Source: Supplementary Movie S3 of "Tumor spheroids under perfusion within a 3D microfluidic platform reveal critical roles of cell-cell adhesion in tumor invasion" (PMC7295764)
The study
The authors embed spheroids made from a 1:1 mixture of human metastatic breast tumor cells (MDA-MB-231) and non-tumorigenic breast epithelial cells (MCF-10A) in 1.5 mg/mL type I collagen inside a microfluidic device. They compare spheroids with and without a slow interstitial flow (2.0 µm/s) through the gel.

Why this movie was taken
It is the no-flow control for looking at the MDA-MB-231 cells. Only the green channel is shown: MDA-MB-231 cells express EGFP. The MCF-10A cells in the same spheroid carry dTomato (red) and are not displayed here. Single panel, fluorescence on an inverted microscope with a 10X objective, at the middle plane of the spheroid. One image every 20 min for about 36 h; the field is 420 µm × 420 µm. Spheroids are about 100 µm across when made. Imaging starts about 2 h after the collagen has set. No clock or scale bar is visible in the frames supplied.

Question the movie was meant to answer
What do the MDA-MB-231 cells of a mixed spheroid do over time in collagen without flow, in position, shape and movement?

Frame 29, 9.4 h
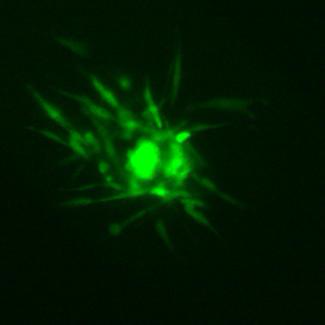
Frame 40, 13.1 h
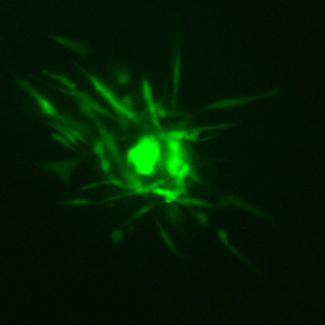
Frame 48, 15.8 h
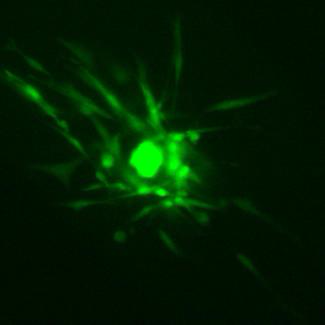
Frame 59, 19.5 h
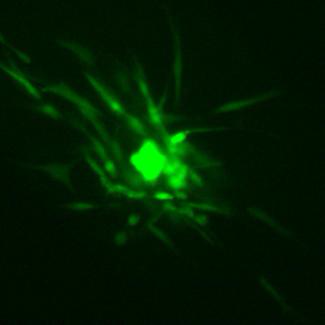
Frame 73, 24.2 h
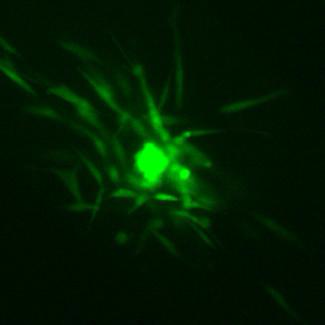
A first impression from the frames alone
First-wave invaders park for most of the movie while staying elongated. Seen: the vertical spindle lies in almost the same place from about 7 h to 36 h. The dim upper-left leader stays nearly put from about 9 h. The upper-right spindle moves only about 20 µm after 13 h. Their tips extend, bend and retract, and the bodies stay spindle-shaped, roughly 110-170 µm from the core. Later cells on the left and lower right pass beyond these distances. Established: MDA-MB-231 migration in collagen is intermittent. Inference: cells that leave first may enter a long polarized but non-translocating state. Possible causes are balanced traction at both ends, dense matrix, loss of a spheroid-derived gradient, or having run off the strained collagen. This could explain why the spread plateaus although other cells still move, and the notes do not connect these cells.

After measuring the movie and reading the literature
Cells leaving a tumor ball mostly stop moving
Tumor cells crawl out of the cell ball, and late in the movie most of those still in view are stretched out but almost still, whether they were first followed early or late, so stopping is not special to the first ones out.

Detachment times were not measured and depth cannot be seen, so two tests the claim needs are missing; tracks are automatic and uncorrected.

What is seen: 3 of 3 named early emigrants leave at 7-11 µm/h and over frames 28-108 shift by only about 8-25 µm while staying elongated, some of which may be core-scale drift. The vertical spindle, however, moves out and back at about 13-18 h, so it is not parked throughout. Late speeds are near the noise floor, taken from one still blob.

What does not hold is that this belongs to the first wave. At 28-36 h in this movie, 4 of 5 tracks begun by frame 28 move below 2 µm/h, but so do 4 of 5 begun in frames 29-60 and 7 of 8 begun later. A lower-right leader sets off at about 12 h, runs until about 20 h, then stands still for 16 h. Cells close to the core are as slow as distant ones, against a lost gradient or exit from strained collagen.

Most cells slow: 12 of 17 long tracks here and 12 of 17 in the other no-flow spheroid, S1. Median speed falls from 3.7 to 1.1 and from 4.7 to 1.3 µm/h, and image self-correlation, which needs no tracking, agrees. In a joint fit, clock time carries the decline in both; track age is negative but unclear.

Evidence against my reading: 5 of 17 long tracks in each movie do not slow; one late cell reaches 18.6 µm/h at 28 h; in S1 only 8 of 17 late-begun tracks are below 2 µm/h compared with 6 of 8 earlier ones, and some S1 cells first followed at 18-20 h run and then stop. An effect of time since leaving is therefore likely to exist alongside the general decline. Under flow, cells slow too (9 of 14), with a clearer age effect, but late-begun tracks are no faster at 28-36 h than in S1. The flow contrast is a weak lead.

The paper pools tracks of all starting times into mean speed and MSD (Fig 5), and its control spread does not plateau (Fig 2C). I found no mention of parking in what I read. The nearest paper, PMC8516896, already describes state-dependent MDA-MB-231 motility with dwell times in the same gel. What remains is a modest, real slow-down in two spheroids that averages conceal; its cause is untested.

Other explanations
1) Stopping set by time since detachment (about 20%). For: S1 late-begun tracks less often slow (8 of 17 v 6 of 8); several S1 cells first followed at 18-20 h start at 6.6-10.2 and end at 0.7-1.5 µm/h; flow S4 age coefficient -0.40 [-0.79,-0.10]. Against: S3 shows no difference by start (4/5, 4/5, 7/8); at 28-36 h tracks under 4 h old are as slow as those over 10 h (S3 1.1 v 1.3; S1 1.5 v 1.4 µm/h). A state unique to the first wave has no support.
2) Distance from the core (about 5%): loss of gradient or leaving strained collagen. Against: S3 at 20-34 h 1.2, 1.6, 1.4 µm/h for 60-100, 100-150, 150-220 µm; distance coefficient +0.14 [-0.03,0.38] in S3 and +0.28 [0.02,0.60] in S1, the wrong sign. In S1 the raw medians are 1.5, 2.2, 1.3, no trend.
3) Survivor bias, fast cells leaving field or plane (about 15% as main cause): some upper-left cells do leave. Against: within-track slowing, 9 of 17 halved in S3 but only 7 of 17 in S1.
4) z movement: untestable; the upper-left cell is dim, perhaps out of focus. Replacement: not seen in kymographs.
5) Drift, bleaching: cannot account for the change.

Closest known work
Nearest: PMC8516896 (opened, passages): MDA-MB-231 in 1.5 mg/mL collagen switching between morphological states with dwell times and different step sizes. Same cell and gel; there the mesenchymal class makes the larger steps, and no clock-time decline in the passages read. Left as new: only the decline over 36 h of spheroid emigrants in 2 no-flow movies.
PMC12369984 (opened, passages): breast cancer spheroids in collagen, phenotype proportions near the spheroid change after about 6 h; no arrest of detached cells in passages read.
PMC4791242 (opened, passages): HT1080 spheroids; radial speed rises with time, contractile matrix pull falls 9-fold by day 3; opposite speed trend.
PMC8378843 (opened, passages): A549 spheroids; outgrowth rate and metabolic activity fall at 36 h; bulk area, other cell.
PMC10350096 (opened, passages): same cell lines, speed inside compressed spheroids.

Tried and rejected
Distance-set stopping; first-wave-only state; drift; bleaching; repeated frames. Early- v late-begun tracks by window in S3: 1.94 v 2.52, then 1.23 v 1.36 µm/h; in S1 2.23 v 2.75, then 1.51 v 1.95: older always slightly slower, overlapping. S3/S5 same-spheroid test inconclusive. The threshold tip trace for the lower-right cell failed (dim cell); kymograph picture used. Correction to my first draft: the lower-right cell at (157,215) is followed from frame 18, so it is another early emigrant and not evidence against the first-wave idea.

